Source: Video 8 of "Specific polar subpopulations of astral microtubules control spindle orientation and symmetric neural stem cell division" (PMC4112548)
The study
The authors image neural progenitors in the developing mouse neocortex, live in tissue slices and in fixed tissue, to ask how the orientation of the mitotic spindle is controlled when these cells divide.

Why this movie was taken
It is the solvent (DMSO only) control for slices given 25 pM taxol, a microtubule stabiliser. It shows one apical progenitor in a coronal organotypic slice of dorsolateral telencephalon from a wild-type embryo. The brain was electroporated in utero at E13.5 with 6Myc-LGN-wt, to overexpress LGN, a protein linking spindle and cell cortex, plus GAP43-EGFP to mark electroporated cells. The caption gives E14.5; the figure legend gives E14.25. The frames are a single greyscale panel, taken to be DNA (Hoechst 33342); no separate EGFP panel is visible. The chromosome plate serves as the readout of spindle orientation. The caption gives a 3 min interval and 17.5 min in total, but the figure legend gives 2.5 min. No clock or scale bar is visible.

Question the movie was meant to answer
How is the chromosome plate of this control cell oriented over time, and does its angle change?

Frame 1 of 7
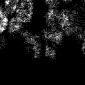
Apical progenitors are the neuroepithelial stem cells lining the ventricle of the embryonic neocortex. They keep a thin process spanning the wall, and their nuclei descend to the ventricular surface for mitosis. There the spindle normally lies nearly parallel to that surface, so the chromosome plate stands roughly perpendicular to it and the cleavage can split the small apical domain between both daughters. LGN at the cortex, with Gαi and NuMA, recruits dynein, which pulls on astral microtubules (PMC8566538). Other work ties this machinery to planar orientation; here extra LGN is supplied, probably strengthening the cortical pull. The study adds low-dose taxol to ask how microtubule stability affects orientation, and this DMSO slice gives the baseline, with plate angle standing in for spindle angle.

Chromatin ends along a common line, and the DNA-free band beyond it is probably the ventricle, which makes that line the apical surface. The best candidate for the dividing cell is the central chromatin touching this line: a broad basal mass over a smaller apical one, a T-shape that would fit chromosomes still gathering on the spindle in prometaphase. Overlapping interphase nuclei could look the same. The brightest chromatin, cut off at the left border, sits away from the surface and is more likely heterochromatin-rich interphase DNA. No plate is formed clearly enough to give a starting angle.

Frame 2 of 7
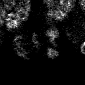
The central progenitor's chromosomes now form a narrow column standing on the ventricular side of the tissue, so this is probably the dividing cell's plate seen edge-on. Its basal mass has narrowed by roughly a third since the last time point, and its long axis is within about 2° of perpendicular to the presumed apical surface. Two dense lobes are joined by a faint waist, with only about a sixth of their signal. That fits a section through a chromosome ring around the spindle, the equatorial ring known to precede a filled metaphase plate in other cells (PMC5832872), although two stacked nuclei are not yet excluded.

The surrounding nuclei have not plausibly rearranged this much in one interval. Apically directed nuclei at E13 cover about 46 µm in three hours (PMC11659106), under a micrometre in 3 min, yet profiles across the field change together. The slice has probably shifted or a different depth is sampled, so part of the column's narrowing may come from neighbours leaving view rather than from congression. The faint slender bodies to the left of the column are too weak for a condensed plate in focus and are probably the edges of neighbouring nuclei. A rim-bright profile at the right border remains unidentified.

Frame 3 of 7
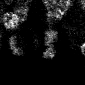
The central progenitor's chromosomes have closed into one continuous bar, so the cell now looks like a late prometaphase or metaphase progenitor with its plate edge-on. The waist between the two lobes carries about twice its former share of signal, consistent with chromosomes filling the equatorial ring as they align, though a slightly different section could add to this. DNA-free space lies on both sides of the bar, where the cytoplasm and spindle halves of a rounded mitotic cell would be.

The plate has tilted slightly: its basal end leans about 6° away from the bright patchy nucleus on the left, a change of roughly 5° since the last time point. The nuclei above drift a little without rotating, so the tilt belongs to the plate. Uneven dynein pull on astral microtubules is a probable cause, but no microtubules or motors are seen here.

The faint slender body between plate and left-hand nuclei has almost vanished, as expected for a neighbouring nucleus leaving focus. The patchy nucleus is rounded and brighter than the plate; bright chromocentres and dark gaps are normal for mouse interphase nuclei, so it need not be in prophase.

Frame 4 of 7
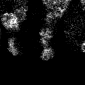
The central progenitor remains in metaphase or late prometaphase while its plate rocks back. The basal end, which leaned about 6° away from the patchy nucleus, now leans about 3° toward it, a swing of 8–9° in one interval. The whole plate and the left-hand nuclei also drift together to the left, but the surrounding nuclei rotate by only about 2°, so most of the swing belongs to the plate. Such rocking would be expected while cortical dynein pulls unevenly on astral asters and before anaphase fixes the axis; the movie shows the tilt, not the forces.

The bar keeps its length and its slim waist between two fuller lobes, and the DNA-free zones still flank it. No chromatids have parted. Because the plate stays within a few degrees of perpendicular to the presumed apical surface, its spindle still lies nearly parallel to the ventricle.

The slender chromatin body at lower left looks straighter, but it is much shorter than the plate and probably belongs to a neighbouring nucleus at another depth. Weak DNA signal spreading beside the right-border body also suggests a slight change in depth.

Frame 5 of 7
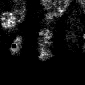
The central progenitor's plate swings again, in the opposite direction: its basal end now leans about 5° away from the patchy nucleus, some 7–8° from its last position. The nuclei above barely rotate over the same interval, so the spindle itself is probably rocking about the planar position rather than turning steadily toward a new axis. This would fit a metaphase spindle whose two asters are pulled by changing, unequal cortical forces.

The waist has filled further and is now almost half as strong as the lobes, so the bar is thicker and more even along its length. Chromosomes completing alignment would do this, as would a section slightly nearer the plate's densest part. No separation into two chromatid sets is visible, so anaphase has not begun.

The slender chromatin body below the patchy nucleus appears to swing by about 35°, far more than the plate. It is shorter than the plate and changes brightness and outline at the same time, so a tilted neighbouring nucleus sectioned at a new depth is the likelier explanation. The sharp square gap in it is an image fault, not missing chromatin.

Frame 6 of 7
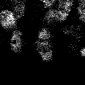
The central progenitor's plate makes its largest swing so far: the basal end tips from about 5° away from the patchy nucleus to 6–7° toward it, roughly 12° in one interval. The nuclei above change with a slight apparent rotation in the opposite sense, so tissue movement does not explain it. The plate nevertheless stays within about 7° of perpendicular to the presumed apical surface, and its spindle therefore remains close to planar.

The plate has also opened: a DNA-poor hollow appears in its apical half, with chromatin bowing out to either side, while its length is unchanged. This may be the first loosening of sister chromatids, or the section may have entered the hollow around the spindle. Two stacked nuclei would also give an upper mass and a lower oval, but the profile has kept the same length and place as the earlier plate, which favours one mitotic figure. No separated chromatid sets are present.

The slender body on the left has become a longer, broader oval with a patchy interior, as an ordinary nucleus would. It is moving away from the ventricular side relative to the patchy nucleus, but nuclei toward the upper right also change profile, so depth has probably shifted somewhat.

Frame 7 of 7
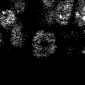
The central progenitor has very probably entered anaphase. Its upright plate has opened into a ring about twice as wide as the plate and roughly a quarter shorter, with two chromatin arms either side of a DNA-poor centre. Summed DNA signal changes by less than a tenth, as expected if the same chromosomes have spread apart. In three other movies of this study, plates open into similar rings at this stage and become two separate chromatid sets within the next time point or two. The arms would then be sister sets moving toward opposite poles, still bridged at both ends by trailing chromosome arms.

The two arms lie side by side and level with each other along the presumed apical surface. The chromatids are therefore probably parting nearly parallel to the ventricle, as in a planar division that could share the apical domain. A plate tilting to face the viewer would also look like a ring and is not strictly excluded, because the movie ends before a clear gap opens and no cleavage furrow is marked.

The left oval is more diffuse and lies farther from the surface, while bright clumps, probably chromocentres, appear at upper right, so some depth change accompanies the event.

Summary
Apical progenitors divide at the ventricular surface. Dynein, anchored at the cell cortex through LGN and NuMA, pulls on astral microtubules to set the spindle, and the chromosome plate lies across it. Extra LGN probably strengthens that pull; DMSO provides the baseline for taxol.

The central chromatin column is the progenitor's mitotic plate. Between frames 1 and 2 (first 2.5–3 min) neighbouring profiles changed together, so the slice or focal plane probably shifted, and a T-shaped cluster became a narrow upright column. From frame 2 to frame 5 (10–12 min) its weak waist filled in, as when chromosomes complete alignment. The plate rocked either side of upright until frame 6 (12.5–15 min), when a hollow opened in its apical half. In frame 7 (15–18 min) it opened into a ring twice as wide, very probably early anaphase. The movie ends before two separate sets are visible.

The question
The control plate stands nearly perpendicular to the presumed apical surface, so its spindle is near planar, but its angle is not fixed. In frames 2 to 6 it lies at about +1°, +6°, −3°, +5° and −7° from upright (plus: basal end away from the patchy left nucleus; image noise about 1°). It therefore rocks by 5–12° per interval over a range of about 13°, with no steady rotation. Neighbouring nuclei rotate little, or in the opposite sense, so this is not tissue movement. In frame 7 the chromatin arms lie side by side along the surface, predicting a planar division. The surface is inferred from where chromatin ends, so absolute angles may be off by several degrees; tilt out of the section is not measured.

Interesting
First, the ring (frame 7) is probably anaphase onset. Its summed DNA signal matches the plate's within a tenth, and rings in three other movies of this study go on to become two chromatid sets. Confidence is fairly high; one more time point, or H2B and tubulin reporters in fast z-stacks, would exclude a plate turning face-on.

Second, this control plate rocks more than the plate in the matching LGN-plus-taxol movie, which stays between about 0° and −5° over four time points before its ring. That fits taxol steadying the spindle through its astral microtubules, but it is one cell each and confidence is low. Many cells measured from plate formation to anaphase, with labelled asters, would test it.

Third, the left oval shifts basally between frames 4 and 7 by about a third of the plate's length, while the patchy nucleus above it moves much less. This may be basalward nuclear migration after mitosis. Confidence is low, because shape and depth also change. Three-dimensional tracking with a ventricular-surface marker and a cell-cycle reporter would test it. The right-border body cannot support a claim of apoptosis: it is cut by the edge, almost absent in frame 5, and reappears elsewhere in frame 6.

